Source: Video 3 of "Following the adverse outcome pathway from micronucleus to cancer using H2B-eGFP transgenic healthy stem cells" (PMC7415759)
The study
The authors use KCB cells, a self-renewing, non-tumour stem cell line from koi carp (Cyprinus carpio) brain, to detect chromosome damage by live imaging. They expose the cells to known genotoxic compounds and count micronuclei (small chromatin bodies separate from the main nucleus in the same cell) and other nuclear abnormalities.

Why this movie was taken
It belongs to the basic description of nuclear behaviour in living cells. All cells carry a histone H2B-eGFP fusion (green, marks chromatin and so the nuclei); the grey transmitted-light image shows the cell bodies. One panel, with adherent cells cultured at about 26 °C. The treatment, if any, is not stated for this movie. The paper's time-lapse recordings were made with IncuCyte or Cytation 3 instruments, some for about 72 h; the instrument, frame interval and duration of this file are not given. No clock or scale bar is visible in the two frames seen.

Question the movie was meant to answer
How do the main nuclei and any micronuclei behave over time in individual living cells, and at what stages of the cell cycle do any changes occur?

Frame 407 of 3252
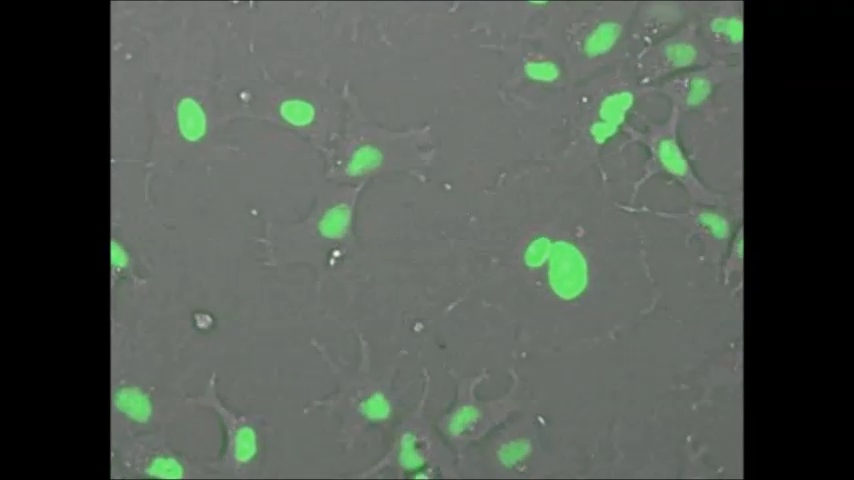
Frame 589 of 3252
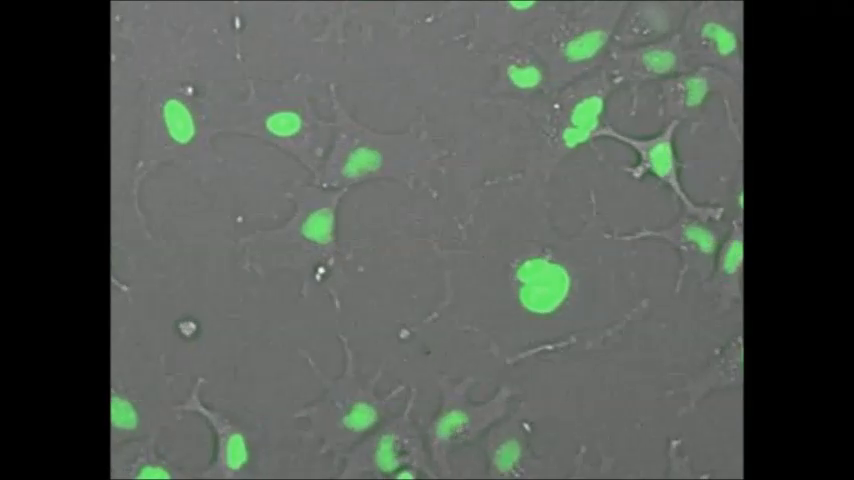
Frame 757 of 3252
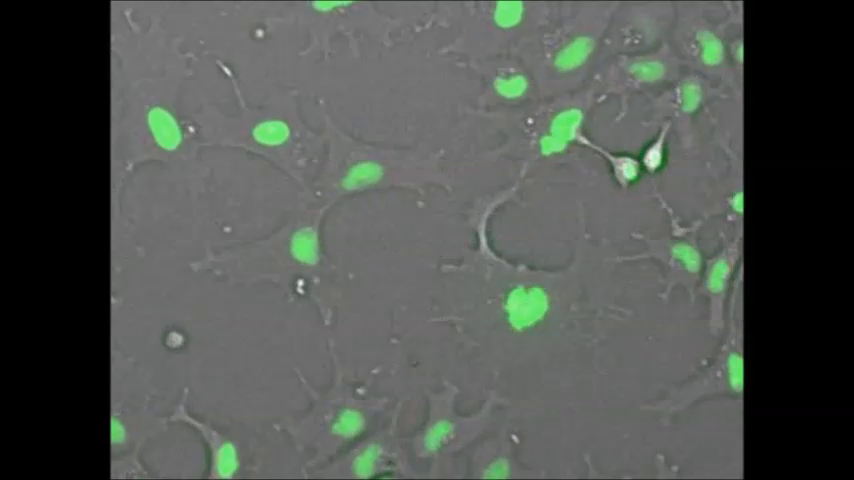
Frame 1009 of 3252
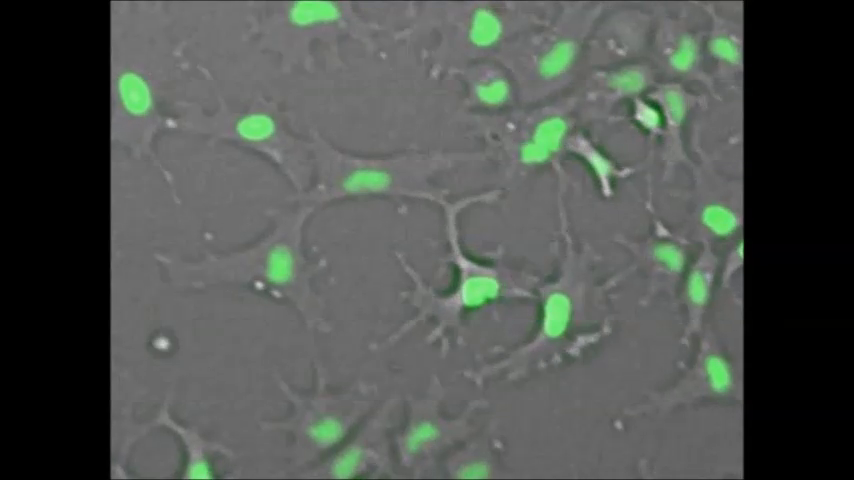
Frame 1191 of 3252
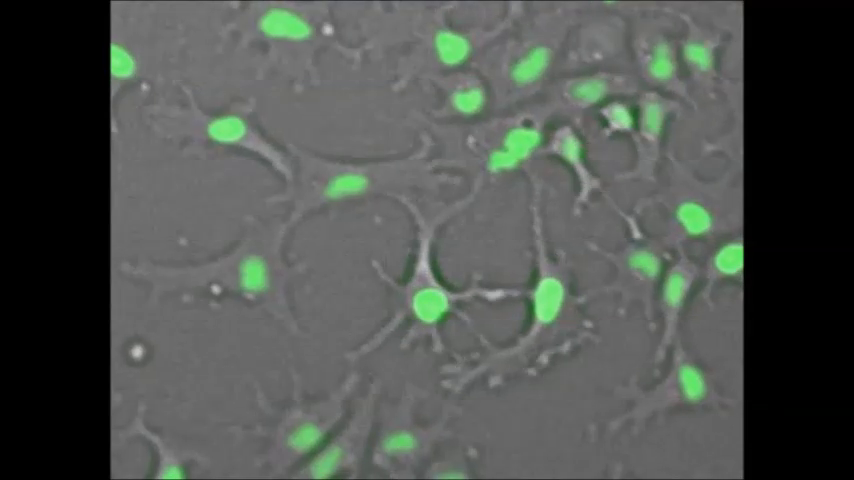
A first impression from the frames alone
Two unequal nuclei enter one bipolar mitosis and leave each daughter with one nucleus. Seen: both nuclei turn ragged together, form one compact bar, and the chromatin separates into two similar masses with no extra body resolved. Known: nuclei sharing a cytoplasm can be driven into mitosis together, and envelope breakdown lets one spindle reach all chromosomes. Inference: mitosis resets an abnormal two-body state that fixed-cell scoring would call damage. Whether the daughters are balanced is unknown.

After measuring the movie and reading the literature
Large and small nuclei divide as one
In one fish brain cell with one large and one small nucleus, the visible DNA gathered into a single plate and split once into two similar halves, leaving each daughter cell with one nucleus and no visible leftover.

The decisive test could not be run: nothing marks the chromatin of the small nucleus, so its route through division is inferred. What follows is one cell and one division.

The event itself is real. A broad koi brain cell starts with two chromatin bodies, the smaller about 0.3 of the larger in area, with a dark gap between them. They drift together and overlap. From about frame 541 only one outline with a cleft is resolved. The mass then turns ragged, tightens to one bar at frames 769-805, splits at 811 and parts by 829. The cell cleaves once. The daughter nuclei are similar (median area ratio 0.93 over 51 time points), and each cell keeps one nucleus to at least frame 2851. No lasting extra body is found by a test that does find a true micronucleus in a neighbouring cell. Repeated images leave only about 25 time points in the stated window.

The interpretation is partly supported. Joint entry into mitosis and capture on one plate is the simplest reading, at about 0.6. Fusion in interphase remains a serious rival, at about 0.27. Extra controls counted against my first reading: several single nuclei in another movie are notched before division, and ring or C shapes are common on entry to mitosis. So neither the notch nor the horseshoe proves that two nuclei persisted. The bright signal is flattened by the display, so chromosome balance is unknown, and 'mitosis resets an abnormal state' is not shown.

No repeat was found: about 39 divisions viewed in the three other movies began, as far as could be seen, with one nucleus. The screen was insensitive and missed the index event.

The source paper cites Video 3 for micronuclei appearing and reintegrating in interphase, naming no cell. Its four figures show no such sequence, nor did a text search of the supplement. If this cell is meant, the movie shows overlap in interphase and single clean nuclei only after a division. But a second cell also sheds a micronucleus and regains a lobe without dividing, so the paper's statement is not refuted.

The outcome is ordinary. HeLa studies report reincorporation at mitosis of roughly 10-24% of micronuclei, and the proposed photoconversion test has been done in RPE-1 cells, where most micronuclear chromatids misaligned. What is left as new is one example in non-tumour fish cells with a large second body.

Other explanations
1) The bodies fused into one nucleus in interphase (about 0.27). For: one outline from about frame 541; the authors report interphase reintegration in this video; pre-mitotic notches also occur in single nuclei. Against: the cleft sits where the bodies met and lasts to 721.
2) One multilobed nucleus joined out of focus by a thin bridge (about 0.1). For: thin contacts come and go at frames 49-121. Against: clean gap at 1-31.
3) Two cells lying over each other (about 0.02). Against: one cleavage, two daughters.
The frame-739 horseshoe decides nothing: one-nucleus cells show C or ring shapes too.
Compatible with any of these: a small fragment lost, or hidden under a daughter.

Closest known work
Nearest: PMC6051344 (opened). RPE-1 cells, photoconverted H2B-Dendra2 micronuclei followed through division: 71% missegregated and stayed as micronuclei, about 30% reincorporated, 77.3% of marked chromatids misaligned. Same: the outcome, and the proposed test. Differs: human p53-knockdown cells, drug-induced micronuclei.
PMC6505630 (opened): PtK1, photoactivated micronuclei; their chromosomes usually missegregate.
PMC7502055 (opened): HeLa H2B-GFP, 10-20% reincorporated; also mitoses after fusion of two nuclei or cells (both labels used).
PMC9968706 (opened): 10.8-24.3% reincorporated, inferred from disappearance after mitosis, as here.
PMC2851613 (opened): micronucleated cells can give daughters without micronuclei; hard to trace in condensing chromatin.
Left as new: one example in a non-tumour fish line, with a large second body.

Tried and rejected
Frame-739 cleft as a surviving wall between nuclei: rejected, same shapes in one-nucleus cells. Notch at 721 as proof of two nuclei: weakened by notched single nuclei. Whole-object signal as DNA content: rejected, clipped and focus dependent. Specks by the left daughter as micronuclei: rejected. Split detector as a frequency: rejected, missed the index event. Mitosis timing: not done, no clock.

